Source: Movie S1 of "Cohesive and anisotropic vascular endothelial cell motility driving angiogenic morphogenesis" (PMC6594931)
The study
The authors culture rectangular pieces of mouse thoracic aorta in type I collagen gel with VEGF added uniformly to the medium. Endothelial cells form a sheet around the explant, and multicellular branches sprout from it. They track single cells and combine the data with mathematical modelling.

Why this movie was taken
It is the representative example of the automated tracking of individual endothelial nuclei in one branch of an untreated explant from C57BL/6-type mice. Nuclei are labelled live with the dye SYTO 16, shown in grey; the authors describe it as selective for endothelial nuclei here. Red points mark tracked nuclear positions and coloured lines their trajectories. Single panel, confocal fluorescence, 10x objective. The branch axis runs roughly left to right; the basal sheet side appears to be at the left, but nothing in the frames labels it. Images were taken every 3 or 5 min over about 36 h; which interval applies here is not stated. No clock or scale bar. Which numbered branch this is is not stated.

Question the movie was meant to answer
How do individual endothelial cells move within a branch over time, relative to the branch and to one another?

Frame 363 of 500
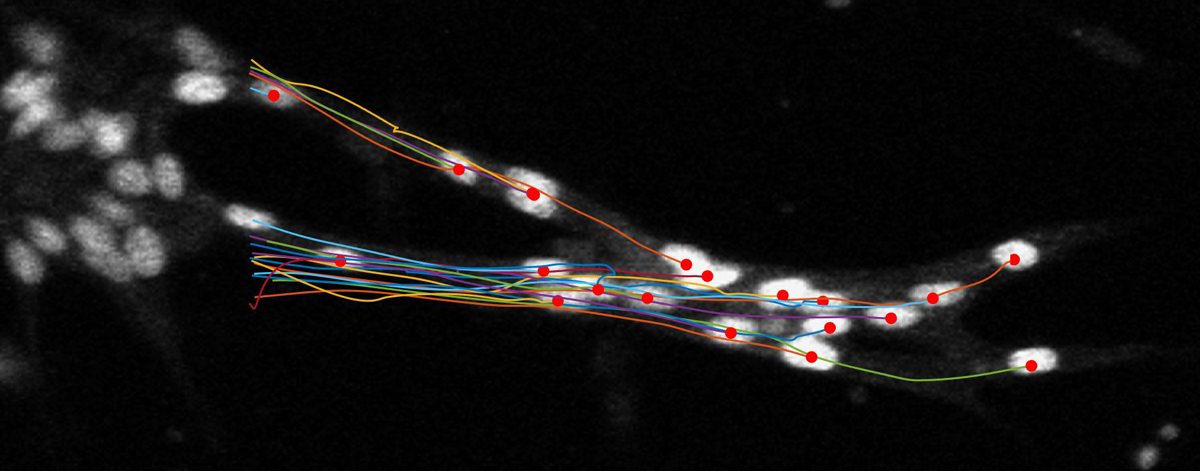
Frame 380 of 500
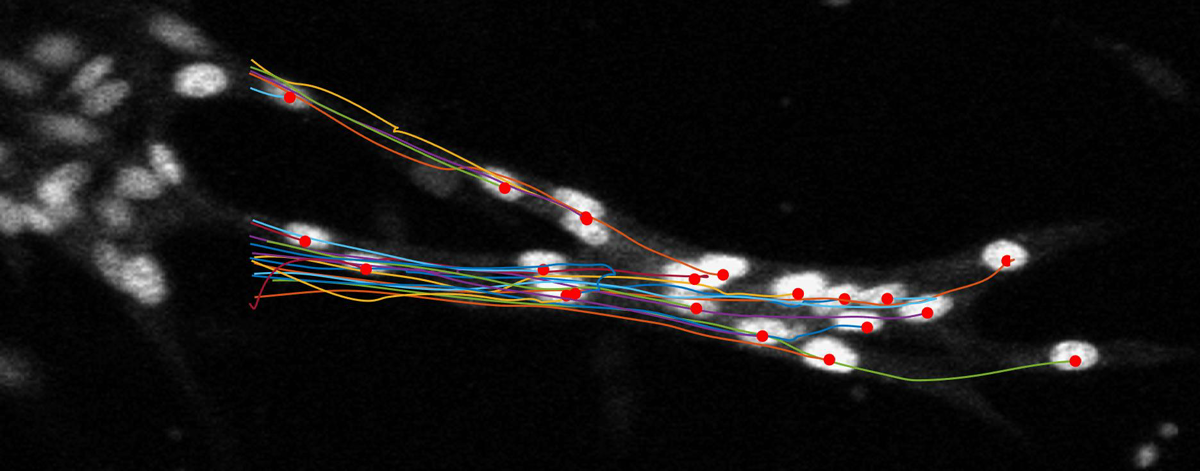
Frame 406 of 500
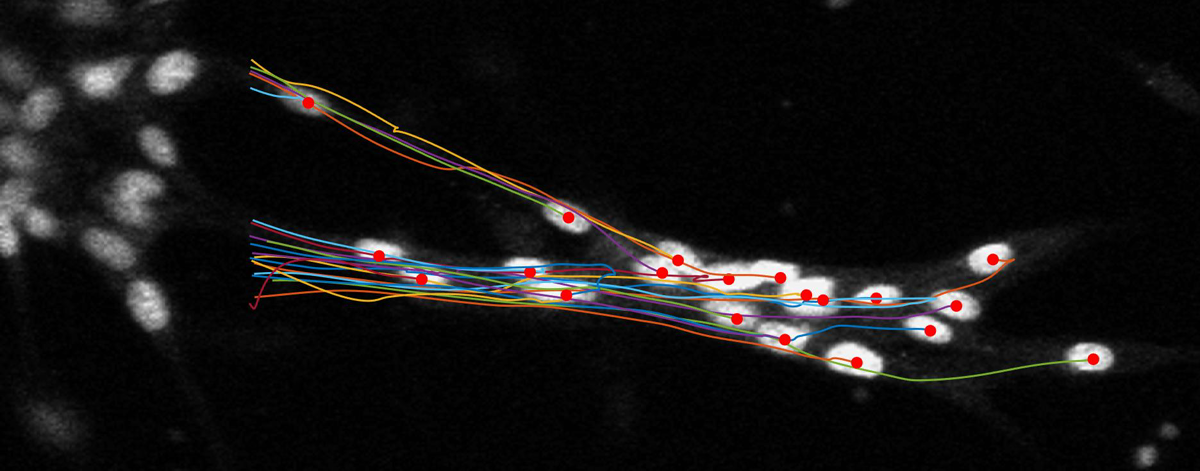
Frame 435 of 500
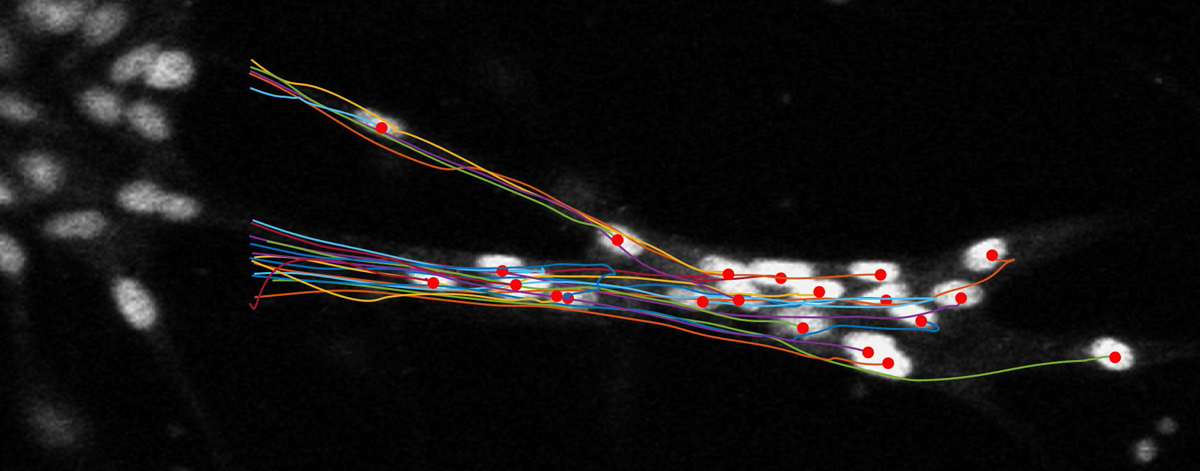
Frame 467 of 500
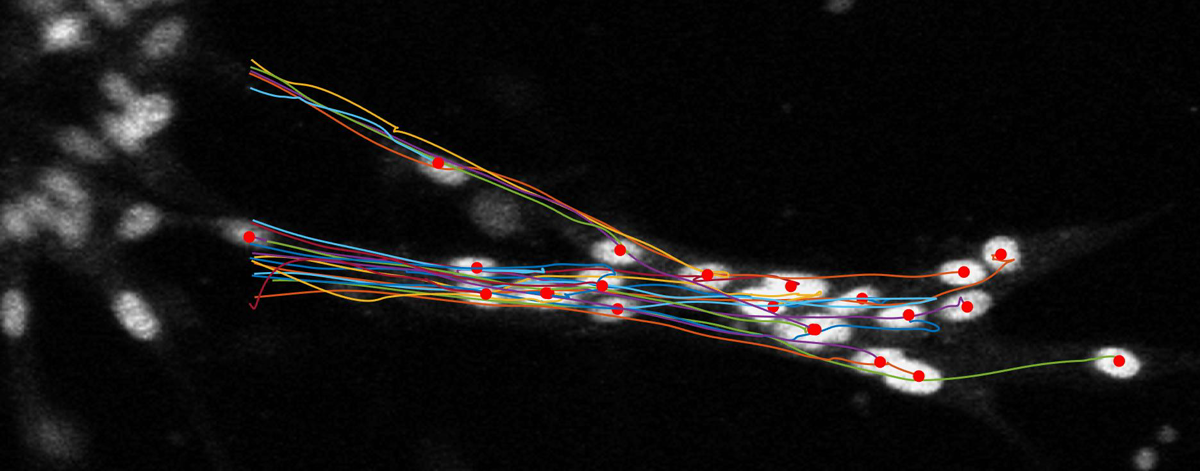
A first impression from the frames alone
A cell from another sprout joins the main cord and reaches the contested tip. Seen: the neighbouring sprout's leader abuts a main-cord nucleus, continues distally at a nearly even pace, passes several resident nuclei and ends level with the main leader. The even pace before and after the first overlap favours passing over rebound. Inference: the tip can be contested by a cell with a different sprout history, so two sprouts can pool their cells before any lumen is shown. The background describes mixing within one branch and does not mention exchange between branches.

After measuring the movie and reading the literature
A neighbouring sprout's leader reaches another sprout's tip
In one filmed case, the leading cell of one growing blood-vessel sprout appears to slip past a cell of a neighbouring sprout, run along that cord and take the lead of one of its two tips.

This rests on one event. Physical joining, depth and labelled identity could not be tested, and no independent repeat was found in the three movies opened.

Endothelial cells in a sprout are known to overtake one another. The question is whether a cell from a second sprout can enter that contest.

The movie is branch #2 of the paper at 3 min per frame. The leader of the upper, neighbouring sprout (N) moves towards the main cord and touches a long, nearly stationary resident nucleus (M) at about frame 359. For some 17 frames they form one blob; then a nucleus leaves distally and another stays.

Motion alone cannot show whether N passed or M was pushed on, and the pace was uneven: 3.2 px/frame before, 2.0 after, then 3.5. Movie S2 helps, being the same field with one drawn track, offset 177 frames. N measured 45x22 px before contact and M 67x25. The departing nucleus was later 46x23 and the one left behind 66x32. The lengths fit passing; the extra width does not, and is perhaps due to a nucleus underneath. The departing nucleus could be measured only after a second close pass. The merged area was close to the sum of the two, so they lay largely side by side. N also turned from about 25 degrees to nearly parallel with the cord and followed its upper edge, which a chance crossing at another depth would not predict.

At frame 500 N is level with the leader of the upper prong. S2 runs on and shows N moving ahead. The two nuclei there are similar in size and touch, so they are told apart by position, but both stay visible. The lower prong's leader was farther out at frame 500. So 1 of 1 side-sprout leader reached and then led one of two prongs; its followers were not shown to.

The paper shows this without discussing it. Fig 3b contains both sprouts, and a faint trace in Fig 2b fits N and crosses the upper-prong leader near 24-25 h. The text speaks of a linear branch, bifurcation and inflow from the sheet, never of two sprouts joining. Branch #2 counts may include cells from the second sprout (inference).

The nearest paper opened is a simulation study in which fused sprouts' tip cells compete. What remains new is one tracked real case. Sliding along the outside of the cord is not excluded, and any effect of sprout history is speculation, since both sprouts grow from the same sheet. A z-stack with mosaic colours and VE-cadherin would decide it.

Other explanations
1. REBOUND / IDENTITY SWAP (N stops, M goes on): about 0.1. For: merged blob; speed drop and extrapolation shortfall; wide trailing nucleus. Against: needs N and M to exchange lengths (45 and 67 px) and upper/lower positions, and M to start from rest.

2. DIFFERENT DEPTHS, CROSSING ONLY IN PROJECTION: about 0.1. For: 2D images, 10x 0.4 NA. Against: N turns about 25 deg onto the cord axis and follows its edge to the tip; near-additive area. M's drift during the pass suggests contact but may be a centroid effect.

3. SLIDING ALONG THE OUTSIDE OF THE CORD without joining: about 0.2. Not excluded.

4. SWAP AT A LATER CLOSE PASS (405-420, or the tip at 480 onwards): 0.1-0.15. Against: N's size is the same before the first overlap and at S2 frames 246-295, and the tip pair is visible as two nuclei throughout. For: neighbours there are of similar size, and the tip pair touches.

5. TRACKER OR DISPLAY ARTEFACT: unlikely; S2 without this overlay shows the same event.

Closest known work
NEAREST OPENED: PMC4654812, a simulation study. Its Fig 4f-h shows two sprouts meeting: they fuse 'and the two tip cells compete for survival of their tip cell phenotype'. It also summarises Jakobsson et al. and Arima et al. on tip overtaking in sprouting assays (not opened themselves). Same: fusion followed by tip competition; overtaking. Different and left as new: one tracked real cell that starts as leader of one sprout and later leads a prong of another.

PMC6594931 (source, opened): same movie; reports mixing, overtaking and tip replacement and plots this cell without saying it came through a second sprout.

PMC6045577 (opened): mouse cornea in vivo, sprout fusion, cell migration in perfused vessels, and merging of two parallel vessels by integration of their cells. No tip takeover in the passages read.

PMC4961802 (abstract only): rearrangement and tip competition in a sprout.
PMC8380458 (abstract only): Rasip1 in zebrafish anastomosis.

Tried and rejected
Watershed shape measures on overlay-covered S1 pixels were unstable after the overlap; repeated on S2, where the sizes are stable only well before and well after it. Checked whether M was two nuclei: it looks like one long nucleus in frames 318-340, though two aligned nuclei cannot be fully excluded. Checked repeated or spliced frames: none. Looked for independent repeats in S3(a) and S4(a): none traceable. Dropped claims: 'nearly even pace'; 'its tip' (only the upper prong, and only level with its leader at frame 500); 'passes several residents' (it moves past others on the upper side, but only the pass of M was tested by size).

